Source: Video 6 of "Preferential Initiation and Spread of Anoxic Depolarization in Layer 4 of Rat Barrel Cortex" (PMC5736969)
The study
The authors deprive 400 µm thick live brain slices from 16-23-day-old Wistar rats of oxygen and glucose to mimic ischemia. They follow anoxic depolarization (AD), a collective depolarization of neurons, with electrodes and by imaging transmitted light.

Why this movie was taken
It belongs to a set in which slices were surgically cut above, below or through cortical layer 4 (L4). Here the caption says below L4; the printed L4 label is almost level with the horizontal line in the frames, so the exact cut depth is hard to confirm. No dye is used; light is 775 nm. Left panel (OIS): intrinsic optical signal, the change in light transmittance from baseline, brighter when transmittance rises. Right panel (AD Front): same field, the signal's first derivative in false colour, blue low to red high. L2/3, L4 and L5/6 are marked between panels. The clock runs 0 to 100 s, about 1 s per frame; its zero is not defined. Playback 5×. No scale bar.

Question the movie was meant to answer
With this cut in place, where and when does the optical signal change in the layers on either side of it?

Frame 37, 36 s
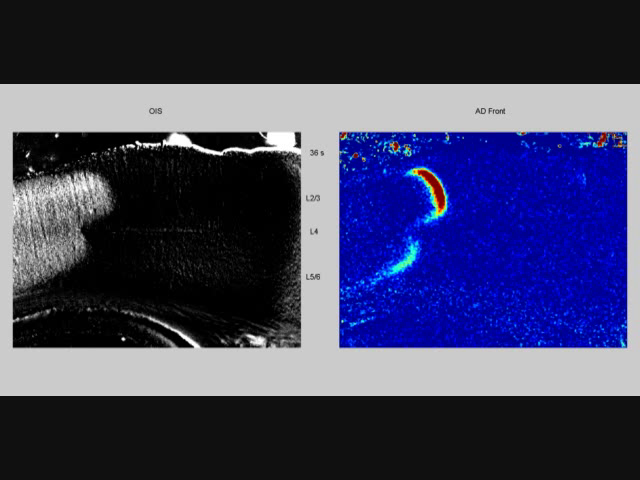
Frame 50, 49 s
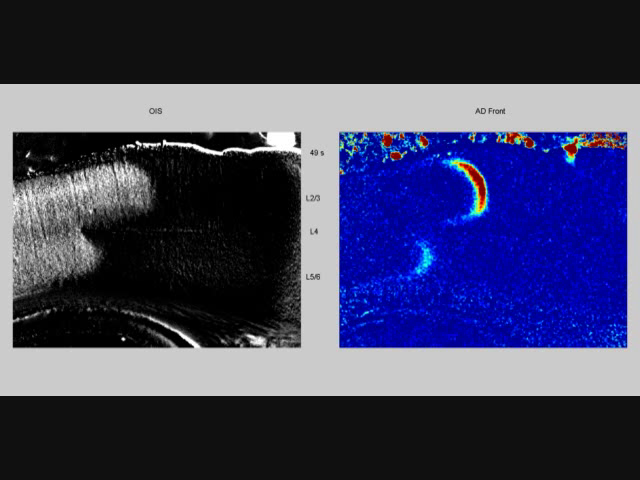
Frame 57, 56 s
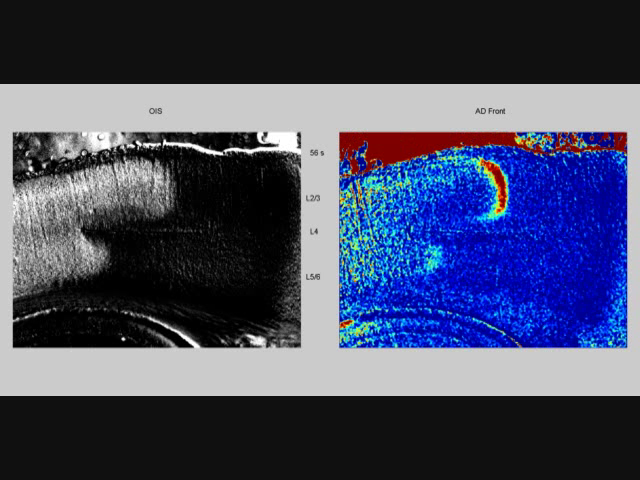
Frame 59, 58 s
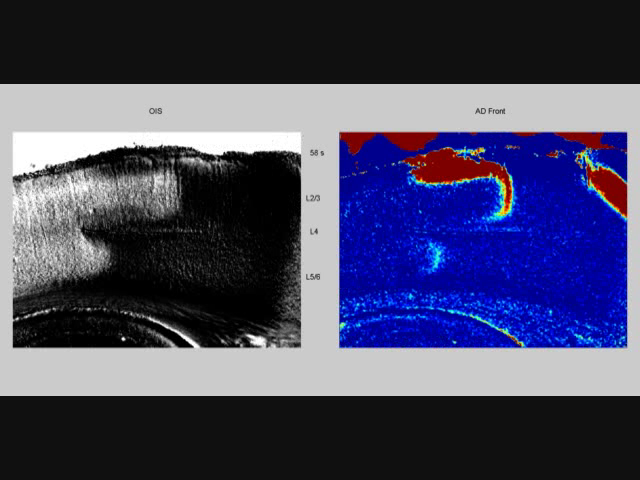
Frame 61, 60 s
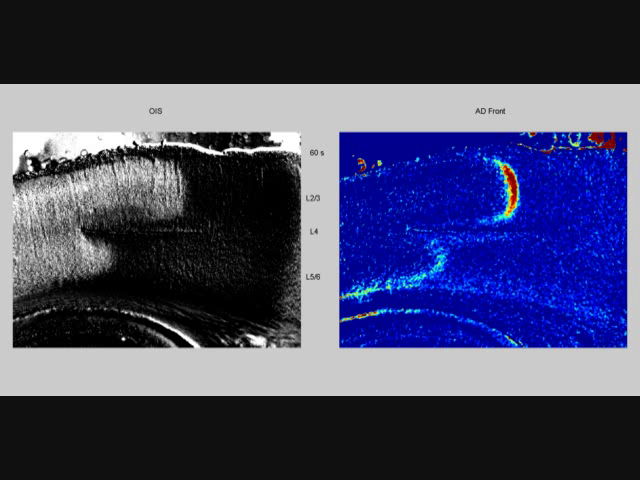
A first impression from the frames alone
A weak, slow AD front persists in L5/6 for about a minute after it is separated from the upper layers. Seen: after the split at about 27-30 s, the deep front neither dies nor clearly slows. It creeps beneath the line at a little under half the L2/3 pace, with a small convex patch of weak derivative, until the fronts join at about 94 s. L2/3 directly above depolarizes much earlier and starts nothing below. Inference: L5/6 can carry AD without drive from directly above, near the lower limit of self-sustaining spread, and vertical drive normally helps recruit it. The same layer was already slower before the cut, so low intrinsic excitability or simple front geometry could explain much of the speed.

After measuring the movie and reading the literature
Deep cortex carries a slow wave after cutting
In one slice, when a cut separated deep cortex from the layers above it, the wave of oxygen-starvation depolarization still crept sideways through the deep layers for about a minute, at roughly 40% of the pace in the upper layers, until it met the wave that had come around the far end of the cut; the paper already reports the core of this.

A wave of anoxic depolarization enters this slice from the left as one curved front and meets the near end of a surgical cut at about 27-31 s. Above the cut it continues at about 3 px/s. Below, a rounded tongue carries on sideways through L5/6 at 1.15-1.18 px/s in three successive stretches, until it fuses with the front that has come around the far end, at about 94-96 s. Deep tissue stays near baseline until the tongue reaches it, although L2/3 overhead depolarized 13-43 s earlier. The wave therefore travels within the deep layers. This is one slice; no other movie has a cut below L4, and no electrode, blocker or isolated deep slab is available to test the mechanism.

The first reader was wrong that the deep front does not clearly slow. Its horizontal edge drops from about 2.0 to 1.16 px/s. Measured at right angles to itself, it ran at 1.46 px/s tilted 42 degrees before the cut and 1.15 px/s untilted afterwards, so most of the apparent slowing is geometry. The remaining fifth could come from the strongly curved tip or damage beside the cut; that is untested.

The brightness step is near normal for L5/6 but takes 6-7 s, against under 3 s in L2/3. Whether the front is close to failing is undecided: its speed is nearly constant, but its derivative peak falls by about 40% before the merger. Slowness after isolation is not special to deep cortex: in the one slice cut above L4, isolated L2/3 mostly creeps at 0.24-0.53 px/s. Nor does every cut have this effect, since fronts under the L4 cut run at 1.66-2.31 px/s. Deep fronts are slower than upper ones in 4 of 5 other movies and only weakly so in the fifth.

The source paper states the main result: AD invades layers disconnected from L4, moving horizontally around cuts at lower speed, so both superficial and deep layers can generate it independently; with cuts below L4, L2/3 leads L5/6 by 49 +/- 6 s, n=5. Figure 4B is this very experiment and shows the tongue and its faint patch. The movie adds only a deep speed and the separation of tilt from real slowing.

One remainder: at the same time and nearly the same depth, the returning front crosses L5/6 downward at 1.80 px/s, against 1.09 px/s sideways under the cut. Front shape, cut damage or position can explain this, so direction-dependent spread is only a possibility. Overall: real, ordinary, already published.

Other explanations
(a) Low intrinsic excitability of L5/6 alone sets the speed. For: deep fronts slower in 4 of 5 other movies, weak in the fifth. Against it as a full account: at nearly the same depth and the same time (78-89 s) the rerouted front crosses deep tissue at 1.80 px/s against 1.09 px/s under the cut. About 0.5 as a contributor, 0.15 as sole cause.
(b) Isolation or cut damage slows tissue near a cut. For: in movie 5, L2/3 isolated above the cut creeps in at 0.24-0.53 px/s over most of its course, with one faster 1.29 px/s stretch in one row band near the meeting point, until about 148-154 s; a poorly responding band lines the cut in movie 6. Against: just below the L4 cut in movie 7 the fronts still run at 2.31 and 1.66 px/s, so not every cut slows its neighbours this much. About 0.45 as a contributor.
(c) The front is sustained by tissue above or by K+ leaking across the cut. Against: the delay to L2/3 grows from 13 to 43 s and nothing starts ahead of the front. Weak subthreshold help is not excluded. About 0.05-0.1.
(d) Delayed swelling or light guiding rather than AD. Against: a sharp travelling edge with amplitude similar to pre-cut L5/6 that merges with the returning front. No electrode in this slice. About 0.05.
(e) Drift, display gain or repeated frames. Against: little saturation, no repeats, similar speed at three thresholds. About 0.02.

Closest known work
Nearest: PMC5736969 (source, opened): same slice and same claim, including lower speed after disconnection. Left as new: only numbers - the deep speed, the fading derivative, and the separation of tilt from slowing along the front normal.
PMC10676372 (opened at passages): in vivo spreading depolarizations often stay superficial, with a barrier between superficial and deep layers; it cites Richter and Lehmenkuhler 1993 for restriction to distinct depths (title seen in its reference list only). Same: layers can be dissociated. Differs: no cut, no oxygen-glucose deprivation, deep layers spared rather than self-propagating.
PMC6305551 (opened at passages): same laboratory and slice type, swelling after AD; no layer or cut speeds in the passages returned.
PMC10034194 (opened at passages): neonatal AD in slices; nothing on cuts in the passages returned.
PMC5742611 (search result only): silicone-probe recordings of spreading depression; not opened.

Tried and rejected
Tested and dropped: repeated frames and saturation; threshold choice as the source of the speed; ignition from the layer above; low amplitude as the cause of the weak derivative (amplitude near normal, rise slow). Not dropped after rechecking: mild weakening of the deep front, since its derivative peak declines by about 40%. A first edge tracker failed in the rows next to the cut because that band barely responds, so speeds come from deeper rows. Undercut blocks beyond x=150 show rising apparent speed because the returning front merges there, and were excluded from the fits.

